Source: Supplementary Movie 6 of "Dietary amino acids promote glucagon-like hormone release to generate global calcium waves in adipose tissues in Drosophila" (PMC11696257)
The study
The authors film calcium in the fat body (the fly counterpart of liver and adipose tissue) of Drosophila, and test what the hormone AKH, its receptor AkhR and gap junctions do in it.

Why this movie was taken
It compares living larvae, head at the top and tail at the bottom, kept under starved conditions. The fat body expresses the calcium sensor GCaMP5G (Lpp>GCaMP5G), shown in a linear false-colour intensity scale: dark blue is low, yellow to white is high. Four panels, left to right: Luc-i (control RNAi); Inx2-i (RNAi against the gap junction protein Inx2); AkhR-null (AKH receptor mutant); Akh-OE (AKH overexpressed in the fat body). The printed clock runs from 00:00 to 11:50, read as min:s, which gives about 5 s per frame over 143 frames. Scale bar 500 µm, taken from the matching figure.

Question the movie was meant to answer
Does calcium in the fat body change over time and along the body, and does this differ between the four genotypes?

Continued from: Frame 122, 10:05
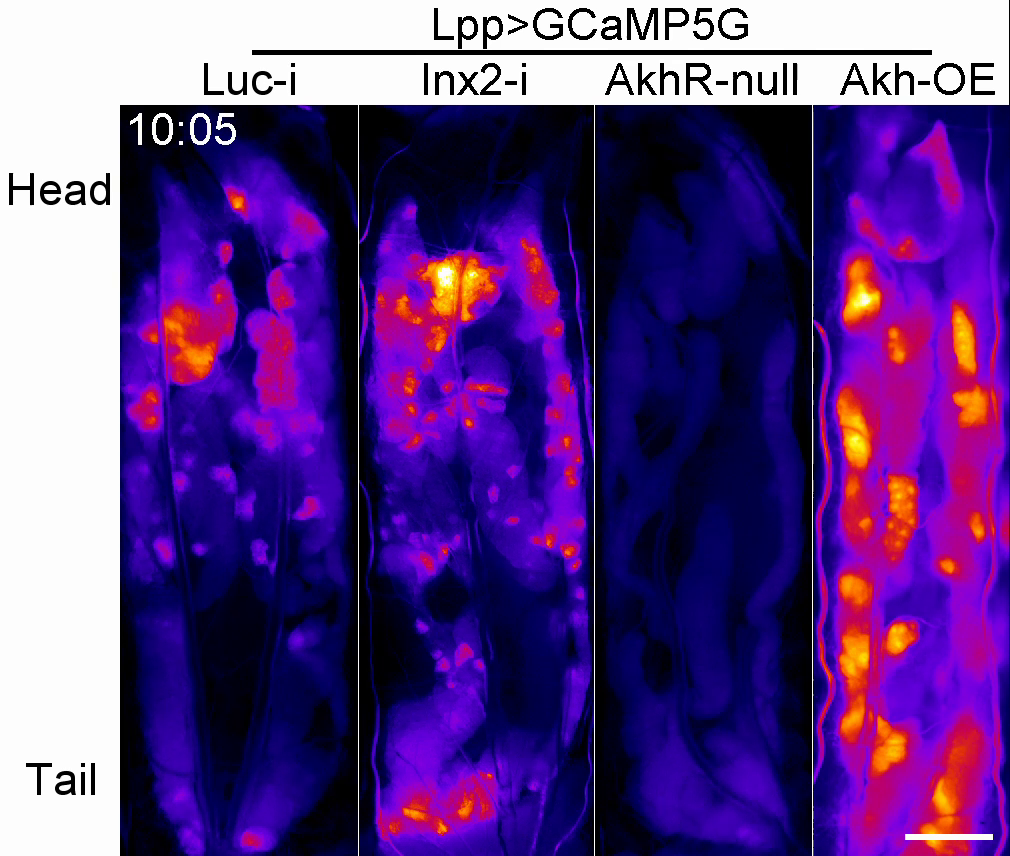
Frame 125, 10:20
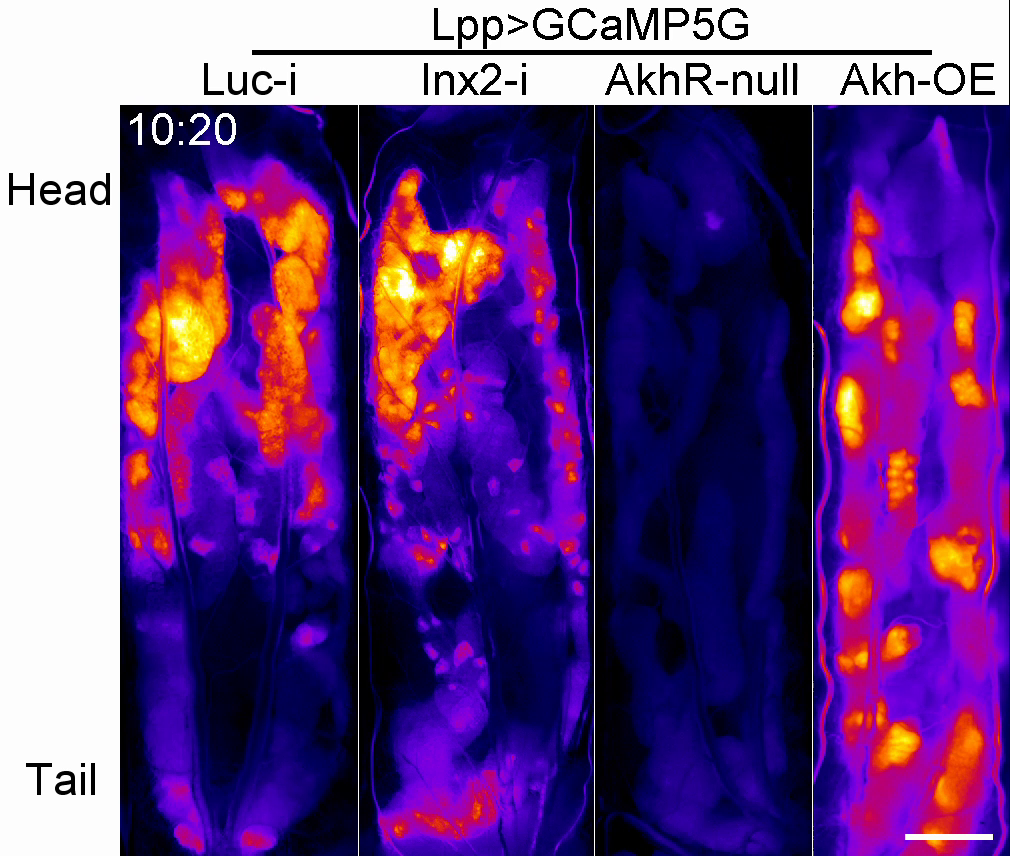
The third round in the control becomes a strong, bilateral anterior response. Within 15 s, separate lobes on both sides rise together, the foremost ones filling alongside those behind, and flank patches strengthen into the mid-body. Near-simultaneous activation of distant lobes suggests circulating AKH, with junctions probably smoothing calcium within each lobe. Posterior tissue remains mostly quiet, with only small spots at the tail tips, so the head-to-tail bias is returning.

Inx2-depleted adipocytes repeat their bridge-then-lobe order. Cells beside the bridge brighten by 10:10, then the lobe fills both headward and tailward over more than a millimetre, leaving one small quiet patch. The mosaic I noted at 10:05 was therefore partly a recruitment stage: a strong enough hormone pulse, or residual Inx2, can produce near-uniform activity. The opposite lobe stays speckled.

In Akh-OE, the foremost arc largely fades as cells ahead of an anterior flank cluster activate and an opposite mid-body cluster ignites by 10:15. AkhR-null tissue shows one faint anterior spot without spread.

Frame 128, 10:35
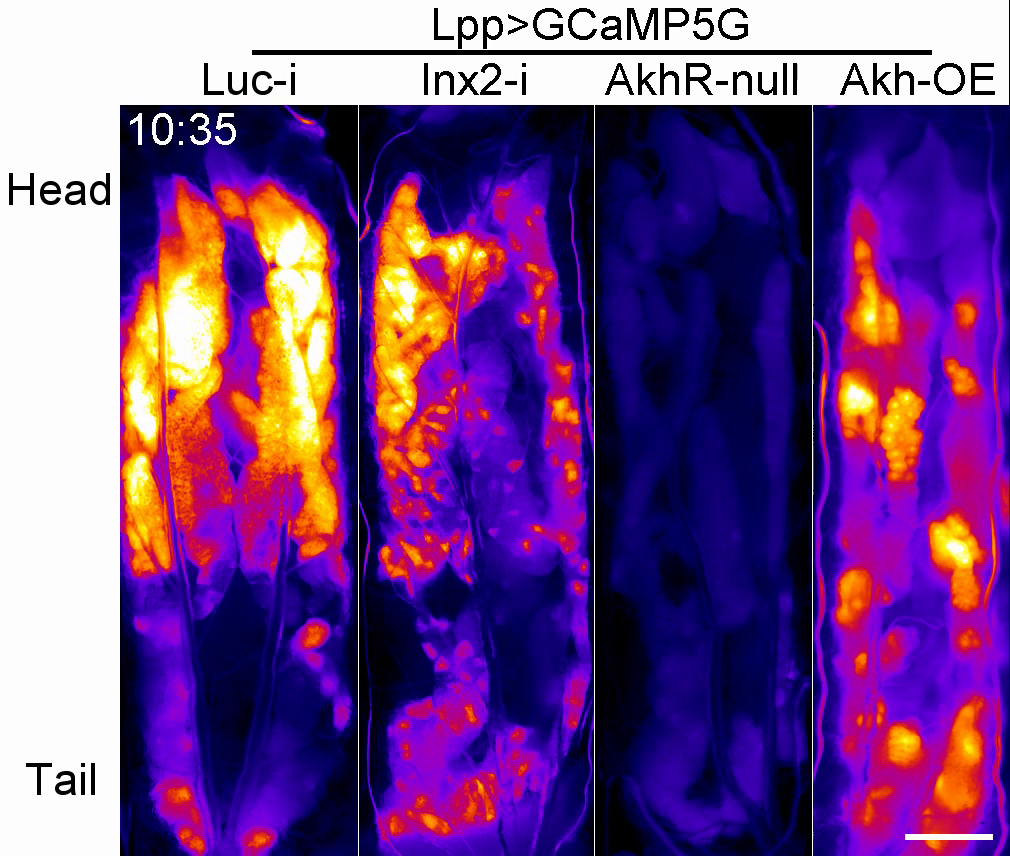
The control's third round now becomes one nearly continuous wave domain across the anterior half of the body. Within 15 s its lobes approach the top of the display scale on both sides, and flank patches fuse into the mid-body. Calcium grades smoothly down the central lobes at the rear edge, as expected if junctions even out responses to renewed AKH. Farther back, a posterior flank cluster strengthens and small groups tailward of it activate, while most tail tissue stays low.

Inx2-depleted tissue also recruits tailward, but as separate bright cells among quiet neighbours; cells scattered through the tail sheet switch on too, before the mid-body fills. A shared hormone cue thus still reaches distant cells, while their unequal thresholds show through.

In Akh-OE, the midline cluster gains active cells several hundred micrometres headward, then joins them, while an opposite cluster extends tailward. Headward spread thus predominates here without being exclusive, as several local sources could produce.

The AkhR-null anterior spot fades as faint flank spots appear near the tail.

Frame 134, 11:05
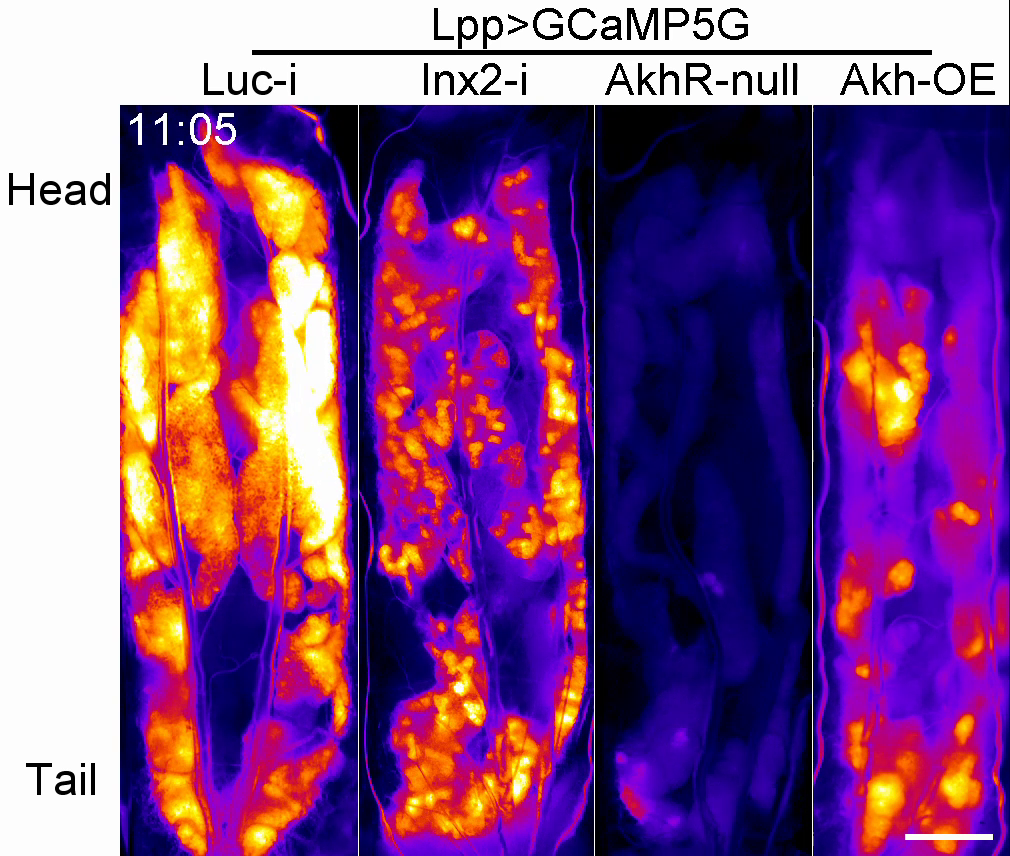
The control's third wave now occupies almost the whole fat body. Within 30 s the posterior flank clusters widen and the tail lobes fill across more than a millimetre, too fast and from too many foci, including the tail tips, for one relayed front. Renewed AKH probably brings many cells to threshold together. One anterior side eases from about 11:00, but the other stays near maximal, so head and tail are active together more than in earlier rounds.

Inx2-depleted tissue again moves its activity tailward: the bridge and adjoining lobe break into a mosaic while the opposite flank and then the tail sheet fill cell by cell, with sharp borders remaining.

In Akh-OE, neighbouring midline and flank clusters fuse and recruit cells ahead of them as the foremost activity fades and the opposite mid-body cluster shrinks.

AkhR-null adipocytes along one tail-lobe edge activate from about 10:55, reaching their strongest signal yet by 11:05. This looks like a genuine receptor-independent event, but it stays local.

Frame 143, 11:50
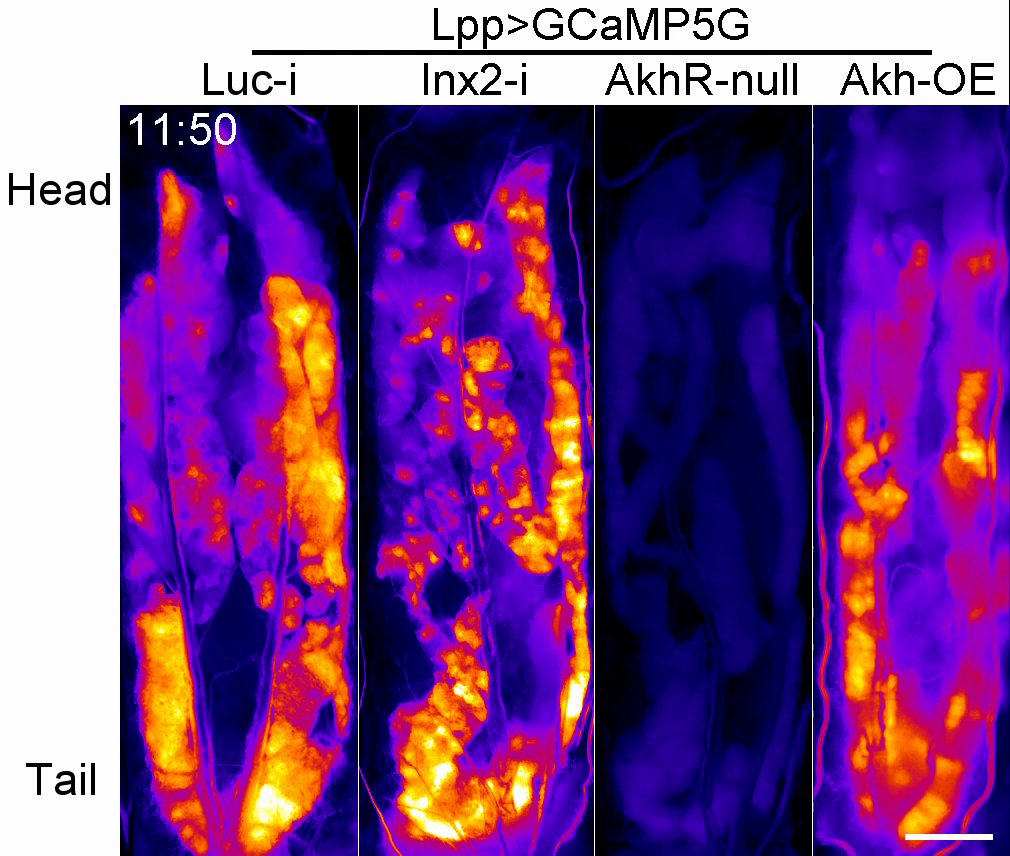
The control's third wave ends like the others: calcium retreats tailward. Its foremost lobe on one side drops first, nearly quiet by about 11:40, and the opposite anterior lobe follows by 11:50 except at its tip, while one long flank stays high. The tail lobes strengthen into nearly uniform blocks, peaking at about 11:30-11:35, and stay high. The overlap of head and tail I noted at 11:05 was therefore a passing stage. Fading AKH drive or desensitisation probably silences anterior cells first.

Inx2-depleted tissue makes the same shift, but its anterior sheet breaks into scattered cells while the opposite flank and tail stay high. In its strong rounds, tailward order thus survives Inx2 depletion, and smoothness does not.

In Akh-OE, the midline cluster fades as posterior flank clusters fuse into a strip over a millimetre long, its front moving headward at roughly 15 µm/s; an opposite flank cluster also shifts headward. Hormone made throughout the fat body probably removes the head-end start, so that waves can begin behind and run forward.

The AkhR-null tail event fades by about 11:20-11:30, so strong organised waves appear to need the receptor, although each genotype is one larva here.

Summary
Fasting larvae are thought to release AKH from the corpora cardiaca near the brain; through AkhR it raises calcium in adipocytes, which Inx2 junctions couple. The control fat body produced three rounds of activity. The first swept from head to tail (00:00-01:05), with recovery following until the tail quieted near 03:10. The second began from scattered foci (about 03:20-03:40), ended in the tail (05:45-06:10) and collapsed by 06:50. After more than two minutes of near silence the third built from about 09:05-09:25, filled most of the body by 11:05 and was retreating tailward at 11:50. Mid-body peaks were about 4 min 40 s and 6 min apart. Pulsed AKH probably drives each round, while pumps and perhaps receptor desensitisation end it.

Inx2-depleted tissue repeated the tailward order in its strong rounds, but cell by cell, with sharp borders between active and quiet neighbours; an extra weak round (about 07:25) stayed anterior. AkhR-null tissue rested near the control's quiet level and made only weak, brief events. Akh-OE tissue had a raised background and was never quiet: its clusters grew, split and, in the anterior and mid-body, moved mostly headward, opposite to the control.

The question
Yes: calcium changes over time and along the body, and the genotypes differ. The control's activity is anterior at 00:00, confined to the tail at 02:35, tail-dominated at 05:45 and patchily restarting at 09:55. Inx2 depletion keeps this broad shift but loses smoothness (02:35, 05:45). AkhR-null lacks strong body-wide waves throughout; Akh-OE has clusters from head to tail throughout.

The movie answers the descriptive question clearly for these larvae, but mechanism only partly. One larva per genotype cannot show how typical each pattern is, although the paper's Movie 1 shows another larva making three head-to-tail rounds about 4.5-5 min apart. It does not show AKH itself, residual Inx2 or sensor levels. AkhR-null's resting signal matches quiet control tissue, so a weak sensor alone is an unlikely explanation; Akh-OE's raised background could still partly reflect more sensor.

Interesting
First, tailward order survives Inx2 depletion while uniformity suffers. From other work, AKH is released onto the aorta (PMC7940354), and the larval heart pumps hemolymph forward through it into the body cavity (PMC11925464). Hemolymph could therefore carry the directional cue tailward while junctions even out local responses. In the paper's isolated tissue (Movie 5), Inx2-depleted cells likewise flash singly or in small groups. I am moderately sure, since residual Inx2 could relay the cue. Test with Inx2-null clones, junction blockers, and altered heartbeat or hemolymph flow.

Second, AkhR-null tissue makes weak events: an anterior spot at 05:45, an episode spread over anterior, flank and tail lobes at 07:35-08:20, and a tail-lobe edge at 11:05. In Movie 4 one freely moving AkhR-null larva also holds a local rise for more than a minute. Another receptor or mechanical strain could cause them. I am fairly sure of the brightening, less of its cause. Co-express a calcium-insensitive fluorophore, and image isolated fat body with and without stretch.

Third, Akh-OE tissue makes local waves, mostly headward at roughly 5-15 µm/s with a mixed spell at about 06:10-08:25, and one widening arc with a recovered centre (09:10-09:55). This suggests an excitable relay with a refractory period, able to run against the control's direction. I am fairly sure of the movement and its bias in this larva, unsure of the carrier. Apply focal AKH pulses to explants under perfusion, with and without Inx2: flow should displace a secreted relay, and Inx2 loss should stop a junctional one.

